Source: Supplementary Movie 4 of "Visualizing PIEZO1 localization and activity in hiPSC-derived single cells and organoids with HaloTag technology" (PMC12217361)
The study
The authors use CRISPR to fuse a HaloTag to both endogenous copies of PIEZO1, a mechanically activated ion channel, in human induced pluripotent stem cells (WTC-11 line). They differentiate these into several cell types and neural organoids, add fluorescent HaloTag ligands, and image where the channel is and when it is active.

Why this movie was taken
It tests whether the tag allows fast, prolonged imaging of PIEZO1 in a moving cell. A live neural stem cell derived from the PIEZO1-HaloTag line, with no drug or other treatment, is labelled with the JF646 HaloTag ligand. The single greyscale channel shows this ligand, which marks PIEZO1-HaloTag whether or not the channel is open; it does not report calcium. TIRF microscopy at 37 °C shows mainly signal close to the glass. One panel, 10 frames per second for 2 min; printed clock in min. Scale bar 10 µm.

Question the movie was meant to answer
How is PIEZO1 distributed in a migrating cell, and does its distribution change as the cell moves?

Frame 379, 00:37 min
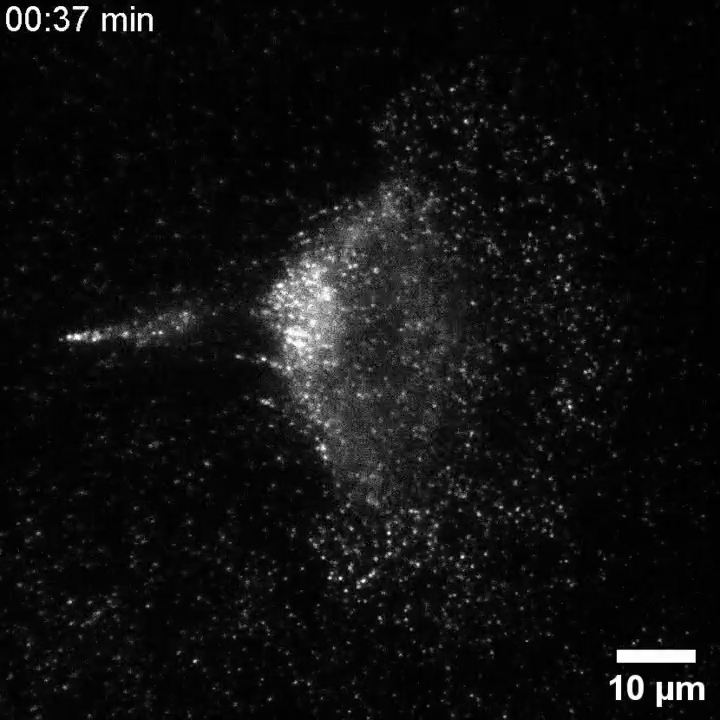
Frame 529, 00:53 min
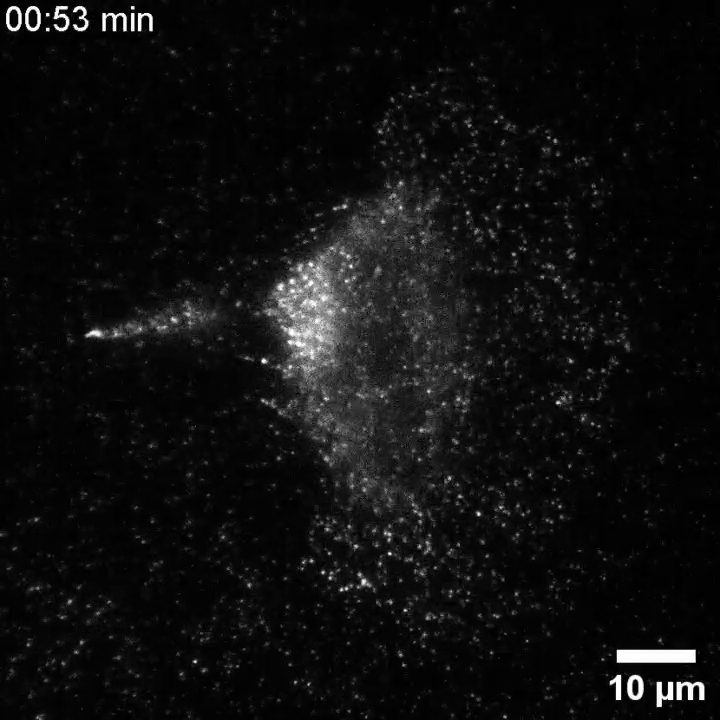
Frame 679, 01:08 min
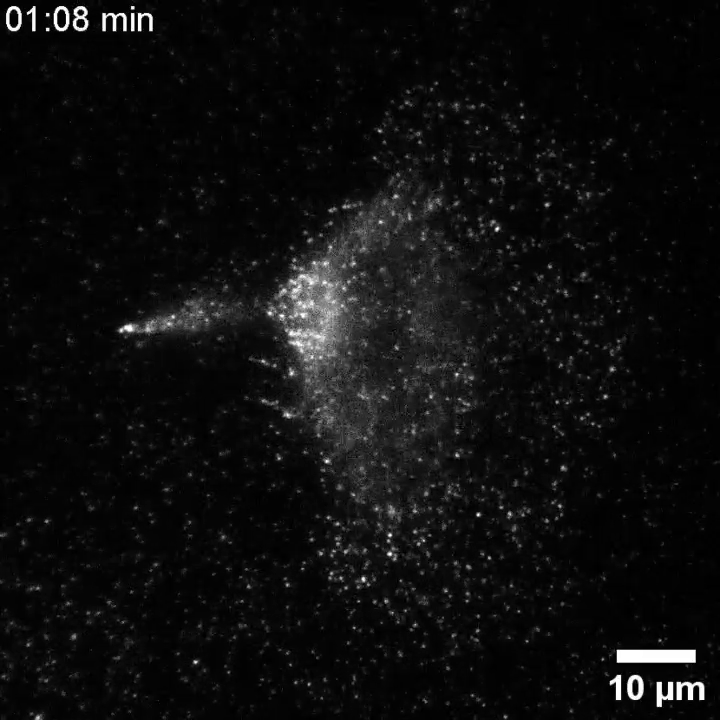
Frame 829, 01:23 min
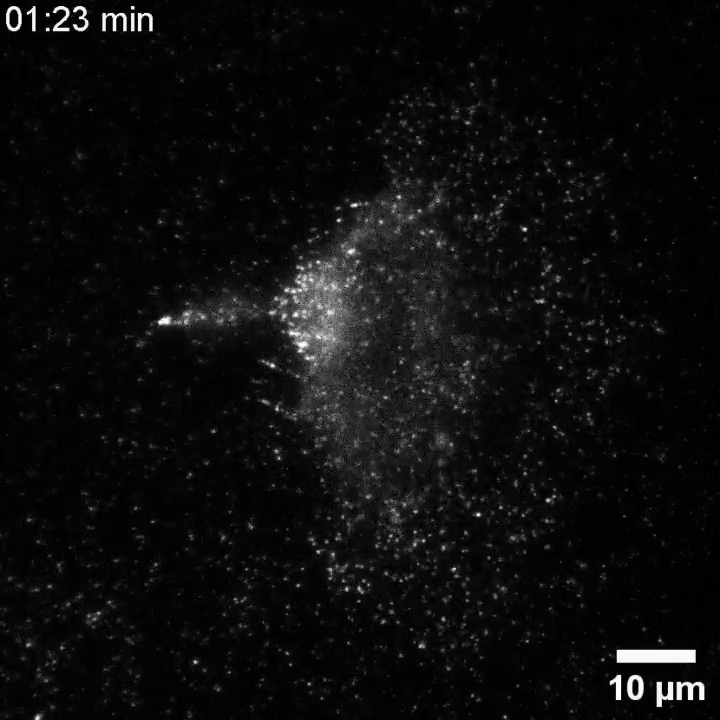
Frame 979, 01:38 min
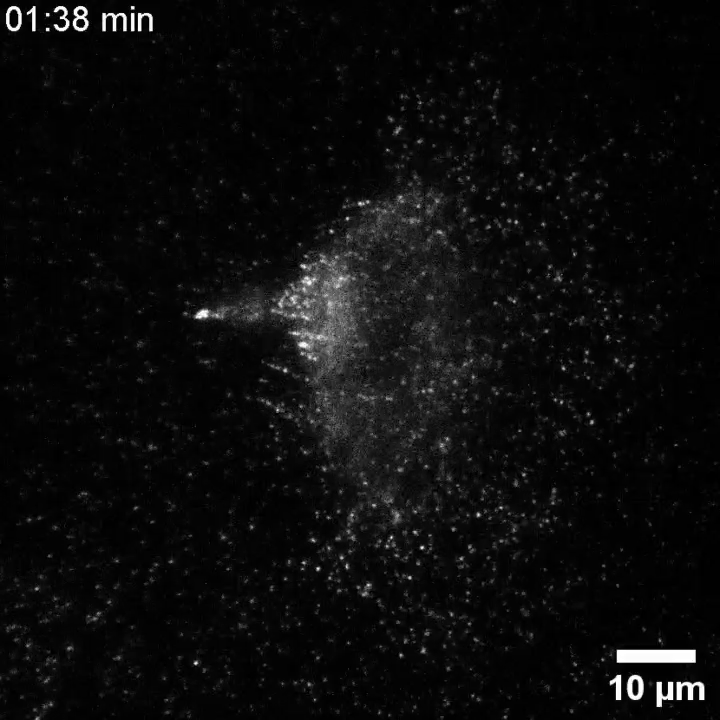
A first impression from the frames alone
PIEZO1 is clearly present, in beads, on thin retraction-fibre-like threads. Frames: threads left outside the withdrawing flank carry PIEZO1 for more than a minute, resolving into rows of beads by about 01:32–01:53. Established: PIEZO1 bends membrane, and in other cells it has been reported depleted from thin outward tubes such as filopodia because their curvature does not suit it. If these are narrow tubes, obvious PIEZO1 on them is unexpected. Inference: channels may be trapped by tethering at adhesions or by being stranded during fast retraction, or may sit in wider swellings along the thread, which would explain the beading.

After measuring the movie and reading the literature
Force channel rides threads behind a crawling cell
In one crawling neural stem cell, the force-sensing channel PIEZO1 sits as beads on all four rear threads measured, and 22 of 27 bead tracks crept towards the cell, although earlier work suggested that membrane curvature would keep the channel from being lost into such threads.

Two limits come first. This is one cell, and with no membrane dye the channel density per membrane area and the thread diameter cannot be measured.

What is seen is clear. As this neural stem cell pulls in its rear, thin threads stay joined to both flanks. All four threads measured carry PIEZO1, from the first frame to the last. Their signal per length is 207-344 units, while the best of 1,872 lines through stray glass spots reaches 111. The knockout neural stem cell field shown by the authors is almost dark. The first reader's observation is therefore confirmed.

Density was the proposed refuting test, and it gives a mixed answer. A micrometre of thread holds as much light as a strip of front fan 4.0-6.5 um wide, so the threads are not visible merely because the background is dark. Against the rear they adjoin, the signal is ordinary: a tube 0.18-0.30 um wide would match the flank body, and about 0.08-0.18 um would match the bright rear. Flat strips would also fit the rear comparison. So nothing shows enrichment over the rear; what it argues against is strong depletion.

Motion corrects the 'left behind' wording, within limits. Outside the cell, 22 of 27 bead tracks moved cellward faster than 0.01 um/s, and 14 of 27 faster than 0.02. None of 25 glass tracks did, though three moved the other way. The upper threads moved most (F1 5 of 5, F2 4 of 6 above 0.02), U was split (4 of 8), and L was mostly slow (1 of 8). Cell-body spots next to the rear also moved (4 of 6), so this may be simple travel with the retracting cell. Trapping or stranding is not needed for the upper threads but remains possible for L. Adhesions, swellings and vesicles are untested, and beading needs no special cause because PIEZO1 is punctate throughout.

The source paper partly reports this: it mentions 'linear organization at the back of the cells' and Fig. 2C outlines the threads, without naming or measuring them in the passages read. The nearest paper opened found Piezo1 almost absent from narrow filopodia, present in wide tethers, and suggested that curvature sensing avoids losing it to retraction fibres. This cell is a counter-example to that suggestion only if these are retraction fibres, and it fits the same physics if they are wide.

A membrane marker with tube width on each thread, plus adhesion and tetraspanin markers, in several cells, would decide it.

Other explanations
1. Adhesion trapping or stranding: about 20%. For: L is largely slow (1 of 8 above 0.02; two tracks of 88 and 117 s at 0.001 or less), and one U bead is nearly still until about 105 s. Against as a general cause: F1 5/5 and F2 4/6 above 0.02. Adhesions untested.
2. Swellings or vesicles inside threads: about 15%. For: discrete beads. Against needing it: PIEZO1 is punctate across the cell. Lower-flank spots are brighter (median 778-1454 against 554-788 in the fan), but that box mixes thread, glass and cell. Untested.
3. Flat strips or folds, not tubes: about 20%, overlaps the main reading. Width limit is only about 0.45 um; a two-sheet 0.45 um strip is 5.7-9.2 times the fan but only 0.8-1.3 times the flank body, so the rear comparison does not exclude strips.
4. Seen only because the background is dark: rejected against the fan; true in the sense that thread density is ordinary for the rear.
5. Dye or shed protein on glass: under 3%. 0 of 25 glass tracks move cellward, though 3 of 25 moved the other way, so not all off-cell spots are fixed dye.

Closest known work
Nearest opened: PMC9719557 (passages). Same: Piezo1 on thin outward membrane. Differs: it found Piezo1 nearly absent from filopodia (radius 25-50 nm) and pulled tethers, in HeLa, HEK293T and endogenously tagged MEFs, but admitted to wider low-tension bleb tethers, and proposed that curvature sensing avoids 'losing Piezo1 to retraction fibers (e.g., Fig. S4b)'. Its Fig. S4b was not opened. Left as new: in 1 NSC, 4 of 4 rear threads carry PIEZO1 at roughly rear-like signal and 22 of 27 tracks creep cellward.
PMC8577841 (passages): rear enrichment in keratinocytes; nothing on threads in the passages read.
PMC12217361 and preprint PMC10769387 (opened): 'linear organization'.
PMC9950420 and PMC13213987: seen in searches only, not opened.

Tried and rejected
Backward 2D tracking merged neighbouring beads and was dropped. The first kymograph linking included spots inside the cell; it was replaced by tracks outside the cell with glass, fan and body controls, which narrowed the motion claim. The threshold cell-edge speed (0.024-0.047 um/s) is rough and jumps, so bead and edge speeds were not matched. The claim of 1.8-3 times enrichment for a 0.1 um tube was withdrawn because it vanishes against the bright rear. 'All glass spots are still' was withdrawn: 3 of 25 moved. Movie 3 is no longer counted as a repeat.

